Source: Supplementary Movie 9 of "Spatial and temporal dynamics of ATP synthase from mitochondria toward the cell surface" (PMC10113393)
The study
ATP synthase, normally a mitochondrial inner-membrane enzyme, has also been reported on the surface of cancer cells. The authors use proteomics, gene expression data and live imaging in cultured human lung cancer and neuroblastoma cells to ask how it gets there.

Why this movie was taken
It is a TIRF microscopy companion to a confocal assay of the mitochondrial outer membrane and the plasma membrane in live cells. TIRF lights only a thin layer at the basal surface of the cell. Green is MOM-GFP, GFP fused to the outer-membrane targeting sequence of TOM70. Red is presumably CellMask Deep Red, the plasma membrane dye used in the confocal assay. The cells are most likely A549 lung cancer cells, as in that assay, but the line is not stated for this movie. No drug treatment is mentioned. Single merged view, 100 frames; two white arrows mark positions, with no legend given for them. Frame interval and scale are not stated.

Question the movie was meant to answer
What happens over time to the mitochondrial outer-membrane signal at the basal surface of the cell, and does it show any interaction with the plasma membrane?

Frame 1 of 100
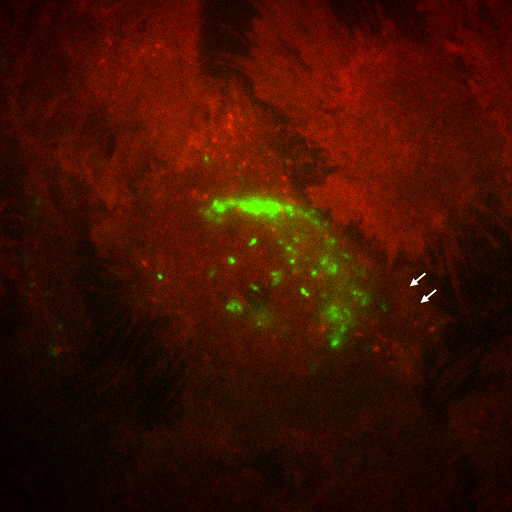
These are adherent human cells, probably A549, seen through the thin layer where the basal plasma membrane meets the glass. In such cells mitochondria normally form a dynamic network: motors carry them along microtubules, and fission and fusion reshape them. ATP synthase sits in their inner membrane, so one way it could reach the cell surface is for whole mitochondria to travel to the plasma membrane and fuse with it or dock there. MOM-GFP marks the outer membrane, the surface that would make first contact, so the movie can test whether mitochondria approach, stay, or pass material to the plasma membrane.

At the start, the basal membranes are spread into broad sheets, separated by gaps with ragged, finger-like margins; small dye-rich spots are probably endocytic vesicles or membrane folds. One cell carries most of the MOM-GFP, as expected if expression is patchy. Its outer-membrane signal forms a dense elongated mass, with separate dots and short rods beyond it. These may be fragmented mitochondria, or just the parts of longer tubules that dip close to the glass. The arrowed sites, toward the cell's periphery, hold no obvious MOM-GFP yet. Overlap with the membrane dye shows only proximity, since the basal membrane underlies everything here; it does not show fusion.

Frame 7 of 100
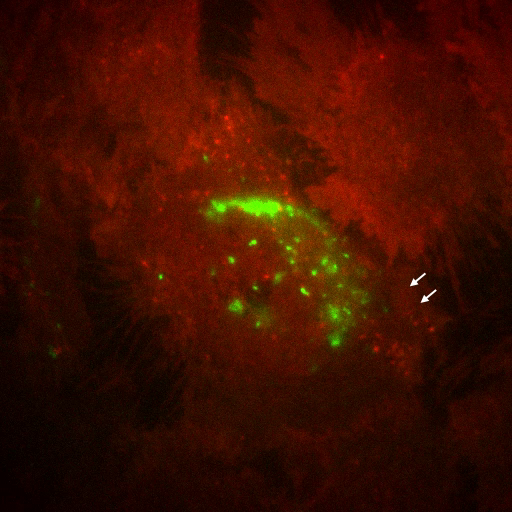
The outer-membrane structures mostly hold their places over these frames, while the small membrane-dye spots rearrange more. Most isolated MOM-GFP dots and short rods shift by less than their own length, so these mitochondria are probably tethered or confined near the basal cortex rather than running along microtubules. The dye spots above the dense mass change position between frames, as expected if many are mobile endocytic vesicles.

The MOM-GFP structures do change locally. The thin tail leaving the dense mass toward the neighbouring cell becomes a smoother, more continuous arc, and one two-lobed structure below it becomes a single blurred patch. Bending, fusion, or tilting into or out of the thin illuminated layer could each explain this. A dye-rich spot now overlaps the end of the dense mass, but a vesicle passing close by would look the same. MOM-GFP has not spread into the basal membrane, and the arrowed sites still hold no clear signal.

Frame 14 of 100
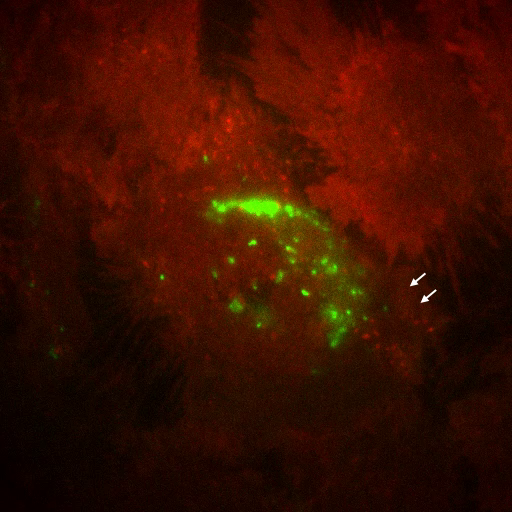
The mitochondria nearest the glass change shape while largely staying in place, which fits organelles that are locally anchored but still flexible. At the lower end of the cluster on the arrow-facing side, a compact MOM-GFP spot gradually gives way to a slanted, elongated structure. Several dots toward that edge also become sharper. Tubules could be stretching out or fusing end to end, or parts of them could be settling into the thin illuminated layer; the GFP signal alone cannot separate these.

The arc leaving the dense mass now looks beaded, but its appearance alternates between smooth and beaded within the interval. This weakens fusion as an explanation for the earlier smoothing and favours undulation in depth; the beads are not evidence of fission.

The membrane-dye spots again rearrange more than the mitochondria. One lies beside a MOM-GFP rod near the middle of the cell, but adjacency does not establish contact. No MOM-GFP spreads into the basal membrane, and the arrowed sites remain without clear signal.

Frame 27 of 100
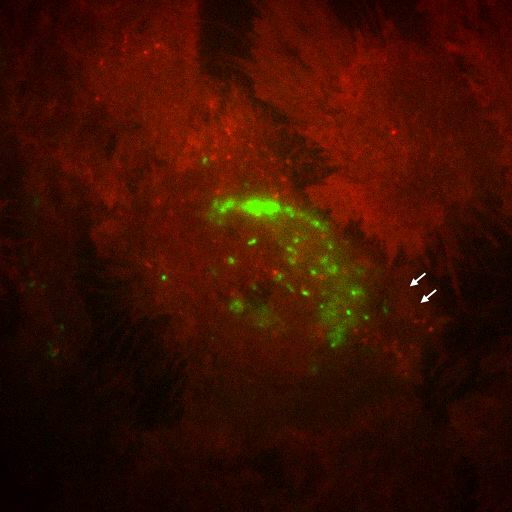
Individual mitochondria are now being remodelled near the glass, still without long-range transport. Near the middle of the cell, a single MOM-GFP rod gives way early in the interval to a shorter body plus a separate rod on its arrow-facing side, and both persist. This could be fission or a second mitochondrion entering the thin illuminated layer; no clear constriction is resolved. A membrane-dye spot repeatedly lies beside the original rod, making a passing coincidence less likely. In other cells, endolysosomes contact mitochondria and can mark division sites, but this spot's identity and physical contact are unproven.

The arc from the dense mass becomes brighter and traceable farther along the cell edge, and this time the change lasts, probably as more of the tubules settle near the basal membrane. Conversely, a dot in the lower part of the cell fades, consistent with it lifting away. It leaves no visible GFP spreading outward, so membrane fusion is not supported. The arrowed sites remain without clear MOM-GFP, although a faint structure nearby is slightly more distinct.

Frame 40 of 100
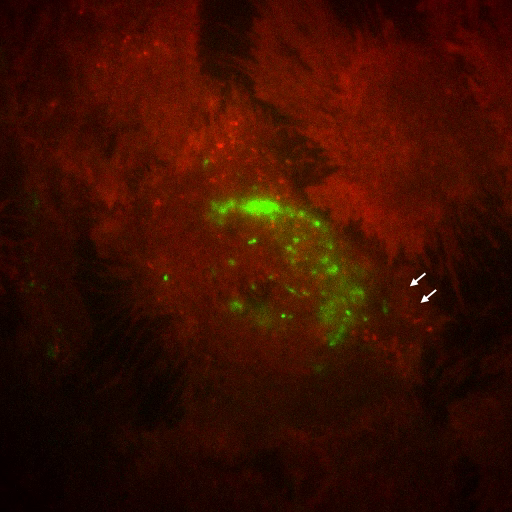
Mitochondria are still moving into and out of the thin layer near the basal membrane individually, rather than travelling together toward the cell edge. The clearest change is in the middle of the cell. A bright rod, in place since the start and lying on the arrow-facing side of the recently appeared one, resolves into two lobes while a membrane-dye spot abuts or overlaps one end. It then loses more than half its MOM-GFP within about three frames (34–37). Its neighbour stays bright and lengthens, so bleaching is an unlikely cause. The rod probably tilted or lifted away; division near an endolysosome is a guess, and no GFP spreads into the membrane. Late in the interval, an isolated dot higher in the cell dims and a small, sharp dot appears lower down, probably a mitochondrion or tubule tip settling near the glass.

The arc again resolves into beads. The stretch next to the dense mass weakens, but the brightest bead farther along keeps its recent gain, so that part of the tubule has probably stayed close to the membrane. The cluster's lower end lengthens into a slanted rod, by stretching, reorientation or fusion.

The dye spot near the shortened central body leaves early in the interval, so any contact there was transient. The arrowed sites still hold no clear MOM-GFP.

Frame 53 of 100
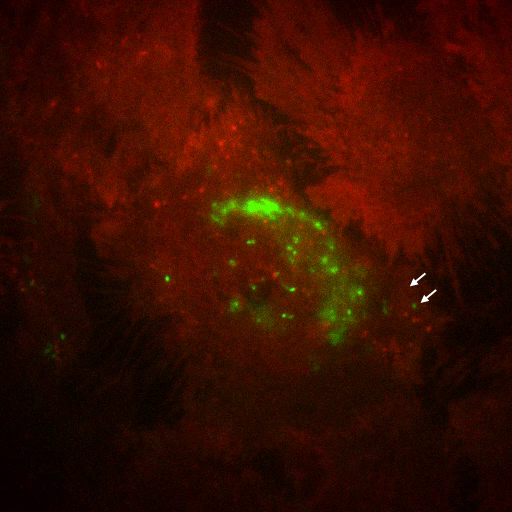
A mitochondrion, or the tip of one, has probably reached the basal cortex at the cell's periphery. A compact MOM-GFP dot at the lower arrowed site builds faintly for two frames, brightens sharply at frame 48, flickers, and is still present at the current frame. It brightens in place and no track links it to the main cluster, so it more likely descended into the thin illuminated layer than slid along the membrane, although a fast run between frames, or a small mitochondria-derived vesicle, is possible. While bright it creeps slightly toward the cell interior, as a structure loosely attached to the cortex might; a visit of several frames fits docking or tethering without proving it. The GFP stays confined, with no spread into the surrounding membrane, so fusion is not shown. The upper arrowed site remains without clear signal.

Elsewhere, exchange with deeper cytoplasm continues: the isolated dot above the dense mass brightens briefly, then fades. In the middle of the cell, the faint remnant of the older bright rod disappears, as expected if it completed its retreat. The more recently appeared rod beside it persists and becomes a curved body with a bright end, so the earlier possible fission product has not been lost, but its origin remains unresolved.

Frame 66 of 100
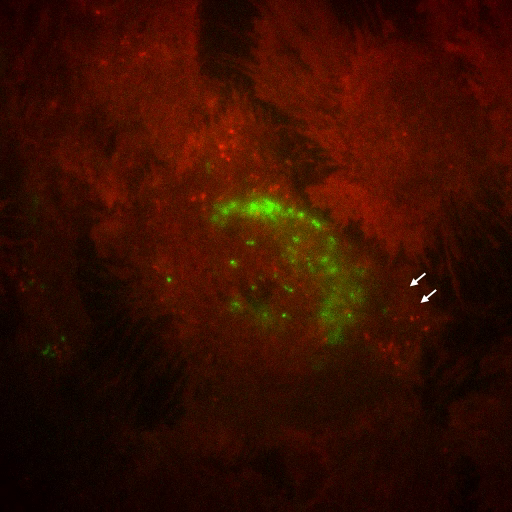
The mitochondrial visit to the periphery proves temporary: the MOM-GFP dot at the lower arrowed site fades over about six frames (54–59) and is gone well before the current frame. The dot does not widen as it fades and leaves no visible GFP halo in the basal membrane. This weakens the earlier reading of stable docking; the dot probably lifted away or moved off, although dilution after fusion could be too faint or fast to see.

In the middle of the cell, a membrane-dye spot and a compact MOM-GFP dot, adjacent at the start, overlap for about eight frames (55–63) while the GFP brightens. At frame 64 the GFP drops while the dye spot remains; the dye spot then fades too, leaving a weak GFP dot at the same place. A transient endolysosome–mitochondrion contact would fit, as would a mitochondria-derived vesicle meeting an endosome, but chance crossing at different depths remains possible.

Several mitochondria below the arc blur and dim while an isolated dot farther inside sharpens, so exchange with deeper cytoplasm continues. The dense mass resolves into two bright lobes, probably by rearrangement of its tubules; fission is not established.

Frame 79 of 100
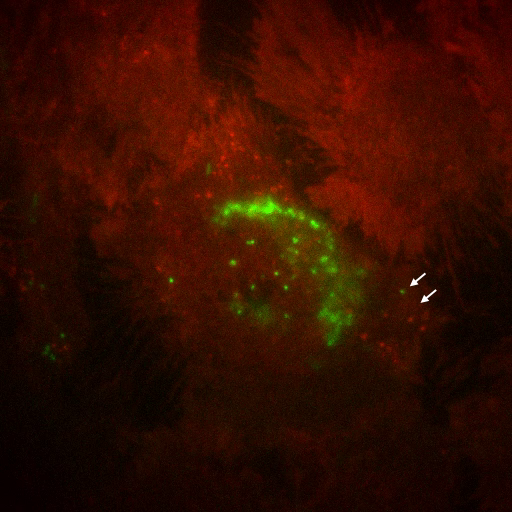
A mitochondrion-derived structure, or a tubule tip, probably reaches the basal cortex again at the cell's periphery. A compact MOM-GFP dot appears abruptly at the upper arrowed site early in the interval (frames 69–70), loses about half its peak signal by frame 75, and remains through the current frame, creeping only slightly inward. It could be the organelle lost from the lower arrowed site returning to the thin illuminated layer nearby, or a separate mitochondrion or vesicle; no track connects them. The faint rod between the main cluster and the arrows fades out over the same frames, but it overlaps in time with the new dot and no track joins them either. The dot's confinement fits tethering to the cortex. It does not widen as it dims, so fusion is still not shown; lifting slightly away from the glass is simpler.

In the middle of the cell, the weak dot left where the membrane-dye spot had overlapped it brightens strongly with no dye spot on it, then dims somewhat by the current frame. Its earlier GFP loss was therefore reversible if this is the same structure, which favours movement in depth. The neighbouring short rod contracts to a dot, probably by tilting away from the basal plane or by shortening. The lowest dots inside the cell blur and dim, consistent with retreat into deeper cytoplasm, while the cluster's lower end briefly sharpens into a slanted rod. The dense mass regains a more continuous outline, weakening fission as the explanation for its two lobes.

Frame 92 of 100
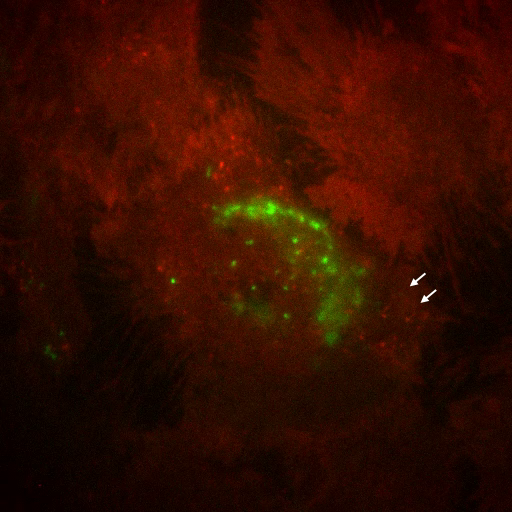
The second peripheral visit also ends: the MOM-GFP dot at the upper arrowed site drops sharply after frame 83, and a faint remnant in the same place fades away by the current frame. Tethering there was therefore brief at most. Other dots stay bright, and one on the opposite side of the cell sharpens, so bleaching alone is unlikely. The organelle, tubule tip or vesicle probably lifted off the cortex in steps or moved away. The remnant is no wider than the original dot and no GFP halo appears in the basal membrane, though a small amount of marker diluted after fusion could go undetected.

The central dot that had brightened also fades early in the interval, and the slanted rod at the cluster's lower end becomes a diffuse patch, as expected if these mitochondria retreat from the basal plane. The dense mass separates into distinct bodies again, probably through tubule rearrangement, while a thin extension becomes clearer along the arc. A membrane-dye spot now abuts a MOM-GFP dot below the arc, but contact or exchange remains unproven.

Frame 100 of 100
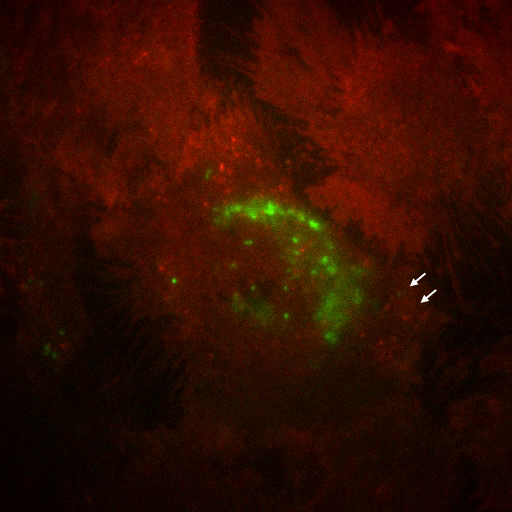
The mitochondria near the basal membrane keep exchanging with deeper cytoplasm to the end of the movie, without lasting recruitment to the cell periphery. A faint, compact MOM-GFP dot reappears near the upper arrowed site over the last four frames, slightly nearer the cell interior than the earlier dot there. The same structure may have drifted inward just above the illuminated layer and dipped back, which would favour lift-off over fusion for its earlier loss; a second organelle would look the same. The lower arrowed site stays empty.

One isolated dot inside the arc fades, most steeply in the last frames, while the short rod beside it holds its brightness, so retreat from the glass is more likely than bleaching. The thin extension along the arc also weakens, while a blurred patch near its lower end condenses into a compact body, as expected if tubules tilt or shift in depth.

Below the arc, the membrane-dye spot becomes a short streak, separates slightly from the MOM-GFP dot and then lies close to it again. The dot persists with no visible transfer of marker, so contact is neither shown nor clearly ended.

Overall, the movie supports brief, repeated visits of outer-membrane-bearing structures to the basal cortex. It does not show fusion with the plasma membrane, though it cannot exclude weak or rapid delivery, and MOM-GFP does not report ATP synthase itself.

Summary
These cells, probably A549, keep part of their mitochondrial population close to the basal membrane. MOM-GFP reports where outer membrane enters the TIRF layer; times are frame numbers only. Throughout, the labelled mitochondria keep a broad arc around the cell interior, and most rods and dots move little from one frame to the next. They bend, brighten and fade individually, most simply by entering and leaving the layer, though fission, fusion and some bleaching are possible. In the middle of the cell, a rod bright since the start loses most of its signal within about three frames (34–37) while its neighbour brightens. Many membrane-dye spots, probably endosomes in part, rearrange faster.

Compact outer-membrane structures appear transiently near the arrowed periphery: at the lower arrow, bright from frame 48 and gone by 60; at the upper arrow, from 69–70, dropping sharply after 83 and lost by about 92, with a faint dot back near the site at 97–100. Meanwhile the dense mass, saturated at first, dims and resolves into smaller bodies, and the lower cluster grows hazier from about frame 40, with a brief resharpening near 79. Retreat from the basal membrane fits, since other dots stay bright. The basal membrane's margins remain largely in place.

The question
The movie answers partly. Outer-membrane-bearing structures do reach the layer next to the basal plasma membrane and change there, and the visits near the arrows are brief. This shows proximity and is compatible with brief docking. The authors' supplement labels the movie as a fusion event, but the frames do not show fusion: each dot dims without widening and no MOM-GFP visibly spreads into the membrane, although diluted or rapid delivery could be missed. The late faint return near the upper arrow fits movement in depth. Overlap with the dye is uninformative, because basal membrane underlies every structure. The movie also cannot distinguish whole mitochondria, tubule tips and mitochondria-derived vesicles, and does not report ATP synthase.

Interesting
Structures near the cell's edges creep inward while the membrane margins hold still. A bright outer-membrane dot opposite the arrows moves steadily by about three times its own width over the movie, and the structure above the dense mass also shifts inward, though it fades midway. Membrane-dye spots at both edges drift toward the cell centre from opposite sides, by similar distances, and the arrowed dots creep the same way while visible. Drift of the whole field cannot explain this. It qualifies my earlier emphasis on confinement: these organelles may be held to a cortex that itself moves. Coupling to retrograde actin flow is possible. The drift is fairly certain, the cause a guess. Co-imaging actin and microtubules, with blebbistatin or nocodazole, would test it.

Dye spots and MOM-GFP recur at nearly the same central place: adjacent in frame 14, overlapping in 55–63, then a bright GFP dot alone in 70–78. This could be a preferred endosome–mitochondrion meeting site. Confidence is low; Rab7 or LAMP1 imaging with randomised-position controls would help.

The lower cluster loses sharp rods to haze while some dots stay crisp. Mitochondria may be lifting selectively, or responding to light stress. The change is clear, the cause uncertain. Alternating TIRF with widefield and varying light dose would separate these.

